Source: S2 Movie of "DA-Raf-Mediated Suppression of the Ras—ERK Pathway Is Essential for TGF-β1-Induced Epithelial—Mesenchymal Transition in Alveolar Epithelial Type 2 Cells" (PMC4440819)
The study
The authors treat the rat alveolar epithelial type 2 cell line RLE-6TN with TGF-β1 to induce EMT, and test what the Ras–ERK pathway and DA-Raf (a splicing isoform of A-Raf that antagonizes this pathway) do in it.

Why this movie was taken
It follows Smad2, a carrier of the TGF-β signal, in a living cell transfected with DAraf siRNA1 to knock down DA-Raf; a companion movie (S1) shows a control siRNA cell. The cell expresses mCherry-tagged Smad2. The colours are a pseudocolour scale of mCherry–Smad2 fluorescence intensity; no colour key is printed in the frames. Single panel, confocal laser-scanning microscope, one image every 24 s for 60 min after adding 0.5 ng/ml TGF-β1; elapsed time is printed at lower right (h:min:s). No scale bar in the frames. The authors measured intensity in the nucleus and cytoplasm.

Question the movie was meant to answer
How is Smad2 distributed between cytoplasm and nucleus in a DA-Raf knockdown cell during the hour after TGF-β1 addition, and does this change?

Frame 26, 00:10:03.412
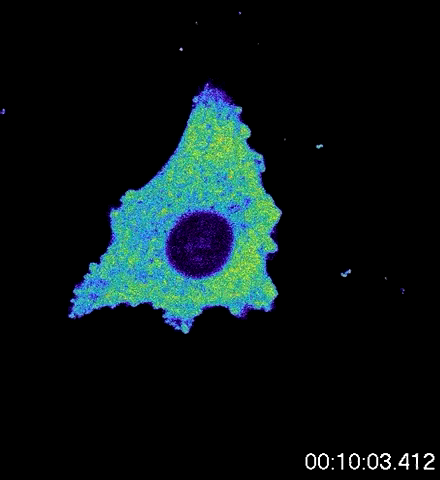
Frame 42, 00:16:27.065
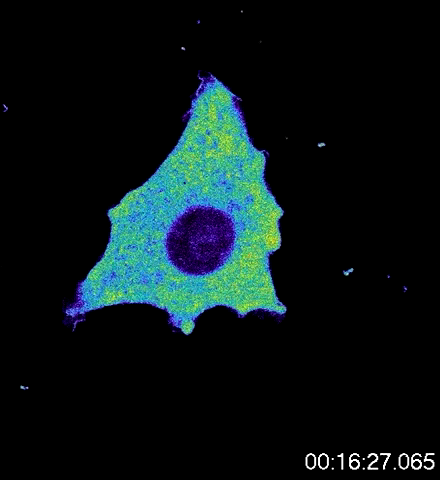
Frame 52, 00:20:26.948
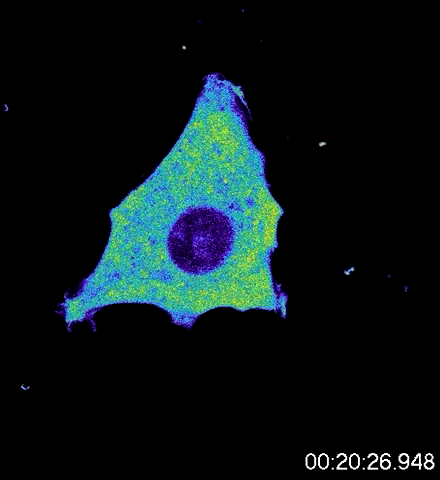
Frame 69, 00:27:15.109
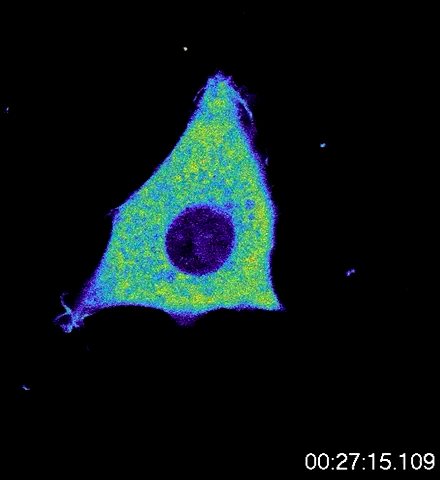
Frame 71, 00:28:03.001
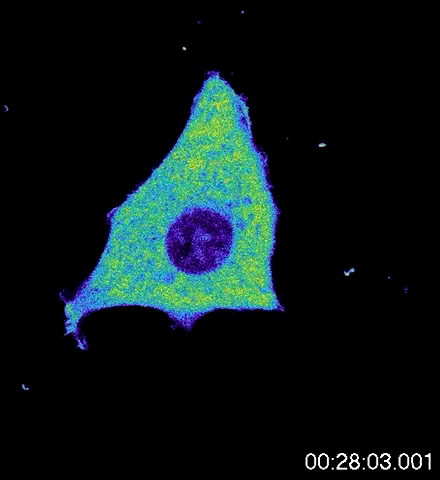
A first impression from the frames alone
The DA-Raf knockdown cell builds a nuclear Smad2 pool slowly and only in part over the hour. Seen: the nucleus is darkest around 8-11 min, starts to brighten near 16 min, and is clearly brighter by the end, yet never matches the cytoplasm. At 48:03 focus is farthest from the substrate and no groove is in section, but the nucleoplasm is still evenly brighter than near 10 min, with nucleolus-like spots left dark. Focus or overlying cytoplasm therefore cannot explain all of the rise. Established: TGF-beta receptor phosphorylation of Smad2 favours nuclear retention, and ERK linker phosphorylation can limit it in some cells. Inference: import is working but retention is weak. Freed Ras-ERK signalling could cause this, as could weak receptor activation, low ligand or excess tagged Smad2.

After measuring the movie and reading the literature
Slow, partial nuclear Smad2 build-up without DA-Raf
In the one filmed lung cell treated to lower its DA-Raf, the TGF-beta messenger Smad2 does collect in the nucleus, but slowly and only to about half the surrounding level within an hour, which the authors already show and plot.

When TGF-beta reaches a cell, Smad2 is phosphorylated and builds up in the nucleus. The first reader saw this happen slowly and incompletely in a cell depleted of DA-Raf, and inferred working import with weak retention. That inference needs photobleaching, MEK inhibition, rescue and phospho-Smad2 staining; none exists for this imaging, so it cannot be judged.

The observation holds in the one knockdown cell filmed (1 of 1). I converted the colours to intensity using the bar in Fig 6A. The nucleus is darkest at 8-11 min and begins to brighten near 15 min. By the hour it is 2.5-2.7 times its minimum, but only about 1.6 times its starting value. Its ratio to cytoplasm goes from 0.21-0.23 to about 0.17 and then to 0.53-0.55; two ways of reading the colours agree. Some of that climb is cytoplasmic dimming.

Focus wanders and shifts single frames. It is unlikely to make the trend: the upward slope survives a block bootstrap with focus proxies included, and all 22 late frames exceed all of the first 40. The darkest tenth of the nucleus, which largely avoids the groove, rises too. Two cautions remain. Focus matching was loose, and the dark nucleolus-like spot brightened in proportion to the nucleoplasm, so it supports the reading only weakly. There are no z-stacks.

The one control cell behaves differently, ending with a ratio of about 1.36. How early the two cells part depends on the colour method, so I make no claim about that.

None of this is new. Fig 6A shows this very cell. Fig 6B plots four cells per group, with knockdown about twofold and control about fourfold at 60 min. Its knockdown whisker reaches about 0.8, so at least one of four knockdown cells apparently had no net rise; partial build-up is not shown to be general. The text calls the translocation marginal. The movie adds only a finer time course.

On cause, the authors propose ERK. Fig 5B shows higher phospho-ERK after knockdown before ligand, but little difference at 60 min, and the MEK inhibitor rescued the EMT marker, with Smad2 not tested. Literature discussed in one paper points both ways: exclusion of Smad2 in epithelial cells, longer-lived phospho-Smad in fibroblasts. Single cells also vary widely in Smad translocation. Weak activation, weak import and weak retention would all look alike here. I score it low: real, and already reported.

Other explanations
(1) Focus or overlying cytoplasm as the whole cause: it moves frames up and down (debris t about 7-8) but the slope survives block bootstrap and 22 of 22 matched frames; about 10%; not fully excluded without z-stacks. (2) Ratio inflated by cytoplasmic dimming or bleaching: cytoplasm falls 0.445 to 0.285, but the absolute nuclear signal also rises; contributory only. (3) Cell-to-cell differences in receptor activation, ligand response or tagged-Smad2 level instead of DA-Raf loss: Fig 6B knockdown cells span about 0.8-3.4 fold at 60 min; cannot be excluded for one cell; about 30%. (4) Colour-scale error: per-pixel inversion gave the control a false jump that the region-mean fit removed; knockdown trend agrees in both; about 5%. (5) siRNA off-target: Smad2 imaging used siRNA1 only; siRNA2 gives the same alpha-SMA result (Figs 4 and 5), which lowers this for EMT but does not test Smad2; about 10%. Rivals overlap and need not sum to one.

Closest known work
Nearest: PMC4440819 (source; text passages, Figs 4-7 opened): same cell, same partial accumulation, same proposed ERK cause. Left as new: only the continuous 24 s trace; nothing conceptual. PMC3412844 (opened): states that oncogenic Ras and EGF acting through ERK exclude Smad2/3 from the nucleus in epithelial cells (citing Kretzschmar), but its own fibroblast data show ERK prolonging phospho-Smad half-life; no DA-Raf. PMC6440972 (opened): Smad2/4 translocation measured in single cells with large heterogeneity; no DA-Raf or ERK. PMC12540644 (not opened, abstract opening only): DA-Raf suppresses ERK at the membrane; Smad2 not mentioned there.

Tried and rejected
A self-organising colour-scale fit collapsed. Per-pixel inversion of the control gave quantised jumps at 36-46 min and suggested the two cells matched until about 34 min; the region-mean fit separates them from about 10 min, so early separation is method-dependent and is not claimed. My control fold (about 6.6) exceeds the Fig 6B upper whisker (about 5.5), so control values are approximate; its ROI was hand-placed from the nucleoli and its ring included dim lamella. Plain regression t values (27, 32) were inflated by autocorrelation and are replaced by the block bootstrap. The dark-spot test is equivocal by ratio. Focus-only and groove-only explanations were judged unlikely.

